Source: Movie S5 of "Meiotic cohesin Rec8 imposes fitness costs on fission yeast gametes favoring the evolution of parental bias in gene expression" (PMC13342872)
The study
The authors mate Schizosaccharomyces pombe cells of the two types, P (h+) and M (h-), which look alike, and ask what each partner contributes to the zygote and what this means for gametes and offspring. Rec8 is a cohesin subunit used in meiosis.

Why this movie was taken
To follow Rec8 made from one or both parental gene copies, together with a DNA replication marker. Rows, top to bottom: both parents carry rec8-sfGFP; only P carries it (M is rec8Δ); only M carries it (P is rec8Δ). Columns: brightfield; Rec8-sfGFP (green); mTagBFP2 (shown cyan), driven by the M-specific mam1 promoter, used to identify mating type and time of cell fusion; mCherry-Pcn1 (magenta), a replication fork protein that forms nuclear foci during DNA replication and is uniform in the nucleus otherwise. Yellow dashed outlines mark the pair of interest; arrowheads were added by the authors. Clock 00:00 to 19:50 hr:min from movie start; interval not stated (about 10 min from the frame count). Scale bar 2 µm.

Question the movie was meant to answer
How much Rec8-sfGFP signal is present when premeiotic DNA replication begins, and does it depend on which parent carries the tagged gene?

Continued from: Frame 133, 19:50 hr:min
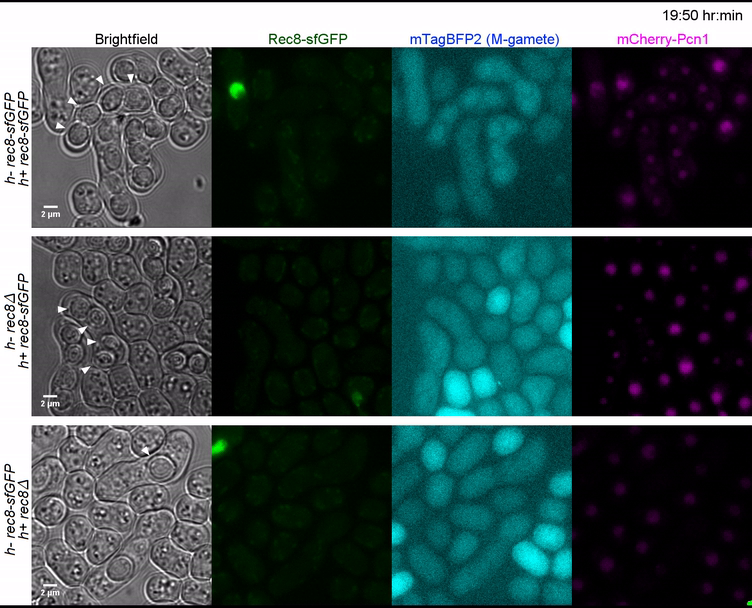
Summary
Starved P and M gametes fuse, replicate their DNA while their nuclei join, pull the zygote nucleus back and forth, divide it and package the products into spores; Rec8 must be present early enough to hold the new sister chromatids together. The marked pairs fused by 03:10 (both copies tagged), 03:00 (P only) and 03:50 (M only). Where P carried rec8, Rec8-sfGFP appeared in the P nucleus from about 02:40, before mTagBFP2 mixed, then in both nuclei. mCherry-Pcn1 foci formed about 30 min after fusion in every row. M-only Rec8 started in the M nucleus at 03:40, was weak at replication onset and rose about eightfold by 05:50. Horsetail-like movement followed in all rows. In the older top- and middle-row zygotes Rec8 fell sharply at 07:30–09:30 as two nuclei separated, and four nuclei formed after a brief escape of Pcn1. In M-only zygotes Rec8 declined for hours, then vanished at 12:30–13:30 without a visible division. At 19:50 the arrowed zygotes hold four, four and one visible spores.

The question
The movie answers this clearly for the marked pairs, but only partly as a general rule, because few zygotes are shown, in one plane. At replication onset, Rec8 is evident in both nuclei when both parents (03:40) or P alone (03:30) carry the tagged gene. With M alone (04:20) it is about 40% of the P-only signal and under a fifth of the two-copy signal, almost all in the M nucleus. By 06:50 the M-only zygotes are bright, so their allele and tag work but deliver late. P-first labelling in four top-row pairs (from about 02:40, 04:10, 09:20 and 11:20), where both parents carry the gene, supports supply made by the P gamete before fusion. The deletions alone could not show which parent normally acts first.

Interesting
1. In both older M-only zygotes Pcn1 leaves the nucleus as the last Rec8 disappears, returns to one nucleus, and one large spore forms around it. Low Rec8 in S phase may weaken cohesion and derail segregation. I am moderately sure of the defect, less of its form: in a histone-marked movie of the same cross in this study, chromatin separates into two masses, then five unequal ones, so fragments may be missed here. Test with marked histones and centromeres, z-stacks and spore ploidy, and by expressing rec8 early in M.

2. Replication begins about 30 min after fusion whatever the Rec8 level, while the nuclei are bridged but not merged. In other work Mei3, made in the zygote, drives this S phase, and foci appear before karyogamy (PMC7815208). So S phase probably does not wait for Rec8 or for complete nuclear fusion. I am fairly sure. Test by timing Pcn1 foci in karyogamy mutants and in crosses lacking rec8 in both parents.

3. mCherry-Pcn1 spreads into the cytoplasm between the two- and four-nucleus stages (08:20–08:40 in the older top-row zygotes), matching the brief loss of the nuclear barrier known in anaphase II (PMC4735346). The third top-row zygote also lost it at 14:50, before its Rec8 fell. I am fairly sure of the first, unsure of the second. Test with an inert nuclear reporter and a spindle marker at shorter intervals.

